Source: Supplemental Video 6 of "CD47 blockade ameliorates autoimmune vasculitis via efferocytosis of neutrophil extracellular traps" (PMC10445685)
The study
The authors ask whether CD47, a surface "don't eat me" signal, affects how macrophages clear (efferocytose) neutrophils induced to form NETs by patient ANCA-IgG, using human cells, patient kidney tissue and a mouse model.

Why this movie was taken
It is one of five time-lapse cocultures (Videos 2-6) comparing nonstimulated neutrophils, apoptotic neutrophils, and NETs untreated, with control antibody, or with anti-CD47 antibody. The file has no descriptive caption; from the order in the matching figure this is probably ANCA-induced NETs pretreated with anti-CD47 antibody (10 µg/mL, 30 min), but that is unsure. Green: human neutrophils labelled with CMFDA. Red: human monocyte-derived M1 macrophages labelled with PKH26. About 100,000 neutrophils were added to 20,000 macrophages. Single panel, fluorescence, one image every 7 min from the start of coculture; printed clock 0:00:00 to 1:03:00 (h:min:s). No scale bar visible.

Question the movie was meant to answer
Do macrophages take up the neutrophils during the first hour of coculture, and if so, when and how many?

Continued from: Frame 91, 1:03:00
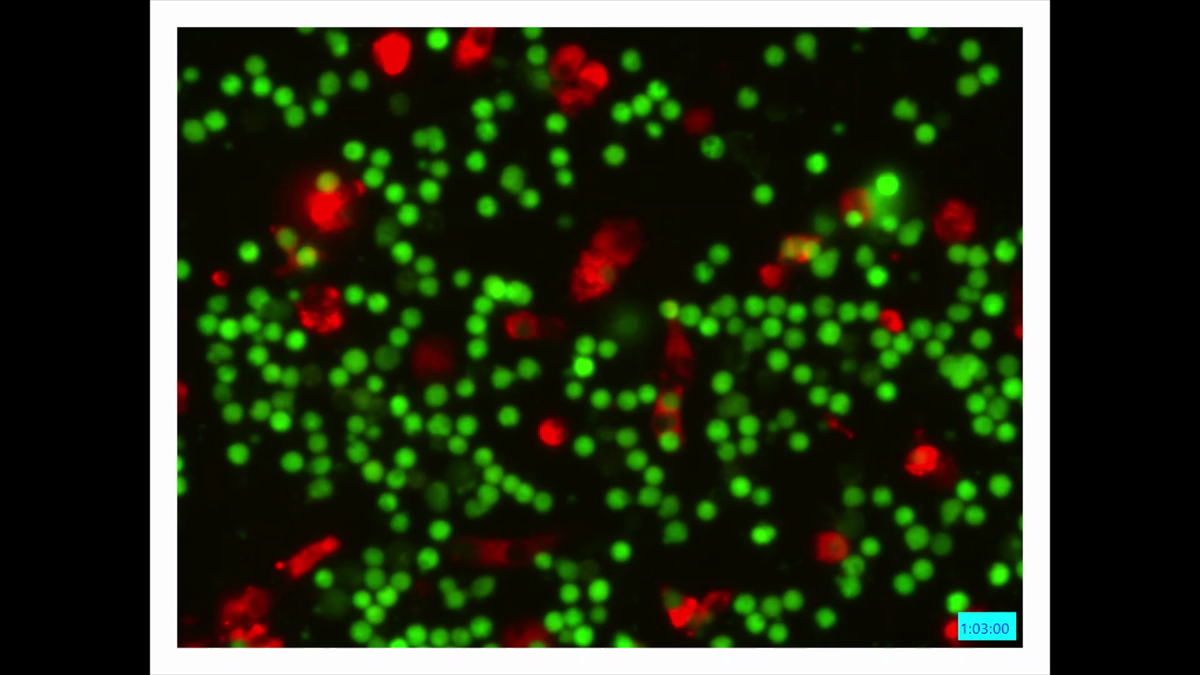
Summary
Macrophages clear dying neutrophils by binding surface ligands, closing an actin-driven cup and digesting the cargo; in other work, CD47–SIRPα signalling recruits SHP phosphatases and restrains this (PMC3779186). Here, human M1 macrophages began almost separate from mostly round, CMFDA-bright neutrophils. Neutrophils in view doubled from about 130 to 260 by 21 min, probably by settling, then levelled off, so early contacts partly reflect delivery. The central macrophage had a pale CMFDA patch at its margin by 7 min and apparently enclosed it by 21 min. A lower left macrophage carried a pale body from 7 min, largely bordered by PKH26 at 28 min, before slipping partly out of the field. The lower right macrophage touched a neutrophil by 21 min, held it within its outline by 35 min and kept it to 63 min. The macrophage right of centre ringed its neutrophil by 42 min and overlapped two CMFDA bodies by 63 min. The curved macrophage reached a neutrophil with a process at 21 min and probably enclosed it by 49 min. Other contacts stalled or reversed, and most neutrophils stayed free. CMFDA dimmed across the whole field, probably by bleaching, so fading cargo alone is not digestion; the lower right cargo faded well beyond this and is the best hint of phagosome maturation. NETs were not visible.

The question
Partly answered: some macrophages probably take up neutrophils within the hour. Contact and partial overlap begin at 7–14 min, the first probable engulfment is at 21 min, and three more follow at about 35, 42 and 49 min. By 63 min, four of roughly 25 macrophages hold convincing cargo; another four or so have probable or partial cargo, including a lower central cell with a thin PKH26 rim around a fading neutrophil. The frames at 0:21, 0:42 and 1:03 show this best, because cargo is bordered by PKH26 and persists as cells move. A single focal plane cannot exclude stacking. Counted the same way, CMFDA bodies closely ringed by PKH26 number 2–5 per frame here from 14 min on, 0–1 in Video 5 (probably control antibody), but 1–4 in Video 4 (probably untreated NETs). With one field each, unconfirmed labels and about 1.5 times more neutrophils here, this does not establish an anti-CD47 effect.

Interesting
1. Several captured targets were already pale, while in the first 28 min only about 2–6% of free neutrophils in view were so dim. The central and lower left cargo were pale at or soon after first contact, and one drawn into the upper left macrophage's flank at 49 min was pale well before. Macrophages may select dye-leaking, damaged neutrophils, although bright cells were also taken. Confidence is moderate. Annexin V and a cell-impermeant DNA dye on the targets would test it.

2. Binding and engulfment look like separable steps. The large upper left macrophage lost a neutrophil by 28 min, then dragged another at its upper edge for about one neutrophil diameter from 42 to 63 min without clear enclosure. Tethering may succeed while cup closure stalls. Confidence is moderate; confocal stacks with an actin reporter and external-only neutrophil staining would separate the two.

3. Cargo differs in how fast it fades. From 42 to 63 min the lower right cargo lost about 44% of its CMFDA signal and the curved cell's about 36%, whereas the central cargo lost about 23%, close to the 22% of free neutrophils. Phagosomes may mature at different rates, or the central cargo may have faded before or have been acidified already. Confidence is low, since overlying membrane and focus also matter. A pH-insensitive dye paired with a pH-sensitive one would test it.

